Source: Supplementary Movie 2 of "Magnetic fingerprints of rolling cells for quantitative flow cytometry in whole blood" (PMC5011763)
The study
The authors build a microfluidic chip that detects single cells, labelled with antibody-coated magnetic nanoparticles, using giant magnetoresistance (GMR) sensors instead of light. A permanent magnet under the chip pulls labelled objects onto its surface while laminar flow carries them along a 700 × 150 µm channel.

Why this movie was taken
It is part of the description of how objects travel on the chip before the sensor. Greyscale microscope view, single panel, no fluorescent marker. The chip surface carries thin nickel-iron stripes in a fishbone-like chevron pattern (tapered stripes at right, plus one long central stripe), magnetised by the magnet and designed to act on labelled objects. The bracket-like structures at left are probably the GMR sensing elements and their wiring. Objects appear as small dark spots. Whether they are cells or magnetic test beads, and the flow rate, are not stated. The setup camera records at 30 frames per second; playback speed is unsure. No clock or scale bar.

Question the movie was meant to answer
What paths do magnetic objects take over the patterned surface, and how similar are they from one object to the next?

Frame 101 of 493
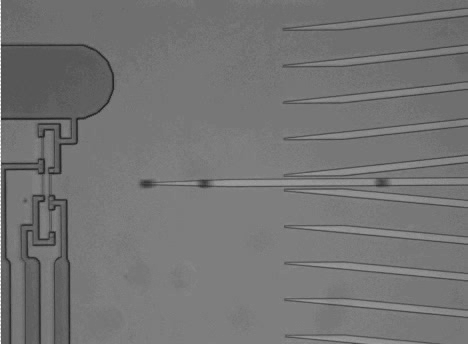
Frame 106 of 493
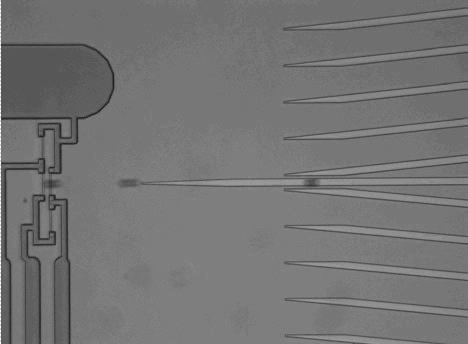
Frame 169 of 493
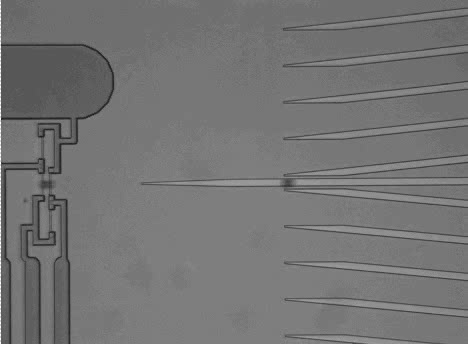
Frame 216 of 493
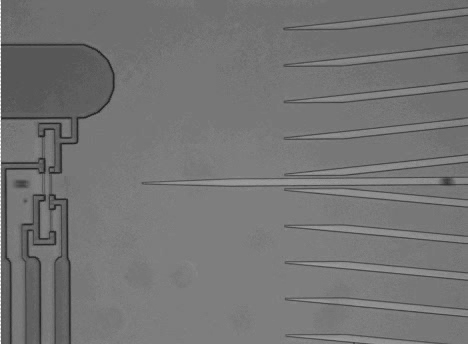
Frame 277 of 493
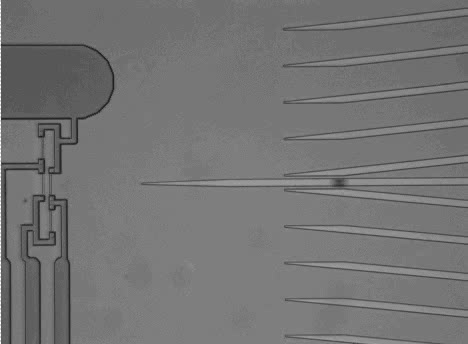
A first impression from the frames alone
Objects speed up just past the magnetised tip, where an attracting tip should pull them back. Seen: the leader at frames 101-106 travels roughly a third farther than the third object, which is still on metal in the same frames. Other objects also quicken past the tip and then ease toward stripe pace near the sensor. None stalls at the tip, and no speed change was detectable on the taper before it. Established: a simple attracting pole speeds objects on approach and retards them after passing; a repelling pole does the reverse. Inference: neither fits alone. Release from floor friction would account for the rise but not for the later easing. A brief lift off the floor followed by being drawn down again, or a local stray field opposing the bias field, would fit both. This matters because the sensor lies inside this relaxation zone, so height and speed there may still be changing.

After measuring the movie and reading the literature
Objects surge after leaving the magnetic guide tip
In one movie, all 13 magnetic objects followed off the end of the chip's magnetic guide stripe sped up just past the tip, mostly by about 20-60%, and then slowed again as they neared the sensor; the cause was not tested.

What could not be tested comes first: no height readout, non-magnetic stripe or moved magnet exists in these movies, so the cause below is inference. What is seen is motion, in one movie.

Magnetic objects (cells or beads, unstated) glide along a nickel-iron stripe, leave its point and cross about 90 px (roughly 100 um, estimated from Fig. 1c) of bare chip to the sensor. The first reader saw them speed up after the tip. That is real. The recording repeats frames, so the firmest test compares objects in the same two pictures: in five objects the first step past the tip is 1.3-1.5 times that of an object still on metal, the second about 1.2. Against their own pace, 13 of 13 linked objects surge (1.22-1.82) and 13 of 13 ease afterwards. Motion blur, a reading inside single exposures, lengthens from 10 to 16.5 px and shortens to 11.5 px.

Two corrections. Speed eases to a plateau 10-20% above stripe pace, not to stripe pace. And one of 14 objects brakes before the tip, to 0.83 of its upstream pace, while the other 13 stay within 7%.

Why? A lasting loss of metal friction explains the plateau, not the overshoot. A step plus a decaying excess fits 12 objects best, and a tip force adds almost nothing. I favour a brief loss of close floor contact at the tip, then drawing down by the magnet (about 55%). Against it, no defocus is seen. A repelling tip pole is plausible from the supplement's field map, but only one object brakes as it requires, and the cell moments given in the paper would make the force weak. Slower objects do not surge more.

The paper reports mean sensor speeds and tests height offset artificially (Fig. 3c-d); no speed profile was found in the text, Figs 1, 2, 3, 5 or supplement pages 1, 6, 7. The nearest paper, PMC11051966, guesses that bumping at the rail tip accelerates cells. Here five objects with no other detected in frame surge at least as much (median 1.44 against 1.31 for three with close neighbours). PMC7260204 models repulsive lifting elsewhere. What remains new is the tracked surge and easing of isolated objects: a new case of a known kind. In Movie 1 two cells speed up where no tip is visible; this neither confirms nor refutes.

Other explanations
1. Timing or dropped frames (<2%): same-picture on-metal objects keep normal pace (5 objects) and blur lengthens independently.
2. Centroid bias from bright metal to bare chip (<3%): the extra 8-18 px per step (26 in object 9) exceeds what such blobs could give, and the excess persists on uniform bare chip.
3. Attracting tip (<5% alone): the vertically magnetised model pulls back at the tip; no stall in 13/13. It could be hidden by other effects.
4. Permanent release from metal friction alone (about 10%): explains the 1.15-1.20 plateau, but easing in 13/13 and worse fit (0.075 v 0.060) speak against it.
5. Repelling pole alone (about 15%): matches object 12, but the other 13 lose at most 7% before the tip.
6. Bumping between cells at the rail tip, proposed in PMC11051966 (<5%): tested in a check. Five objects with no other object detected in the frame have median peak ratio 1.44 (1.22-1.82); three with a neighbour within 60 px have 1.31. Crowding does not raise the surge.
7. Purely topographic step-off with no magnetic role: included in the best explanation and not separable from it; untested.

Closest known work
Nearest: PMC11051966 (keyword passages opened): same kind of chip, later. It says cell interactions at the tip of the magnetic rail probably increase at high concentration 'so that bumping accelerates the cell', and that aggregates protruding into the flow pass faster. Same: acceleration at the rail tip; height raises speed. Differs: a guess from sensor speeds, no tracks. New here: 13/13 tracked objects surge, including five with no other object detected, and then ease.
PMC7260204 (keyword passages opened): repulsive stray fields of soft-magnetic elements lift and speed microbeads in simulation; height is hard to observe. Differs: rotating or switched in-plane fields, no flow past a guide tip.
PMC4701312, PMC9013386, PMC12838995 (search openings only): transport over magnetic patterns; no surge past a tip in these openings. Helou 2013 and Reisbeck 2018 (references 18 and 23 of PMC11051966) were not available to me and could hold it.

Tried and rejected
First row band for the kymograph missed the path, corrected to y about 182. First per-object script crashed, rerun in a check. Defocus as a height readout: no change on bare chip, so no support for lift. Metal pace against peak step: r = -0.1, so slower objects do not surge more. Object-12 fits use up to five parameters for 13 steps and some values are absurd; only its raw steps are used. Adding a tip force to the decay model improved the fit only from 0.060 to 0.059. Movie 1: two cells rise from about 36-38 to 65 and 51 px per picture at x about 290-220, but boosted and summed images reveal no stripe end, and speckles suggest chevrons continue there; neither repeat nor control. If the stripe is continuous there, that rise would count against a tip-specific cause. Movie 3: central stripe runs out of frame; objects not tracked. Scale of about 1.1 um/px is estimated from Fig. 1c.

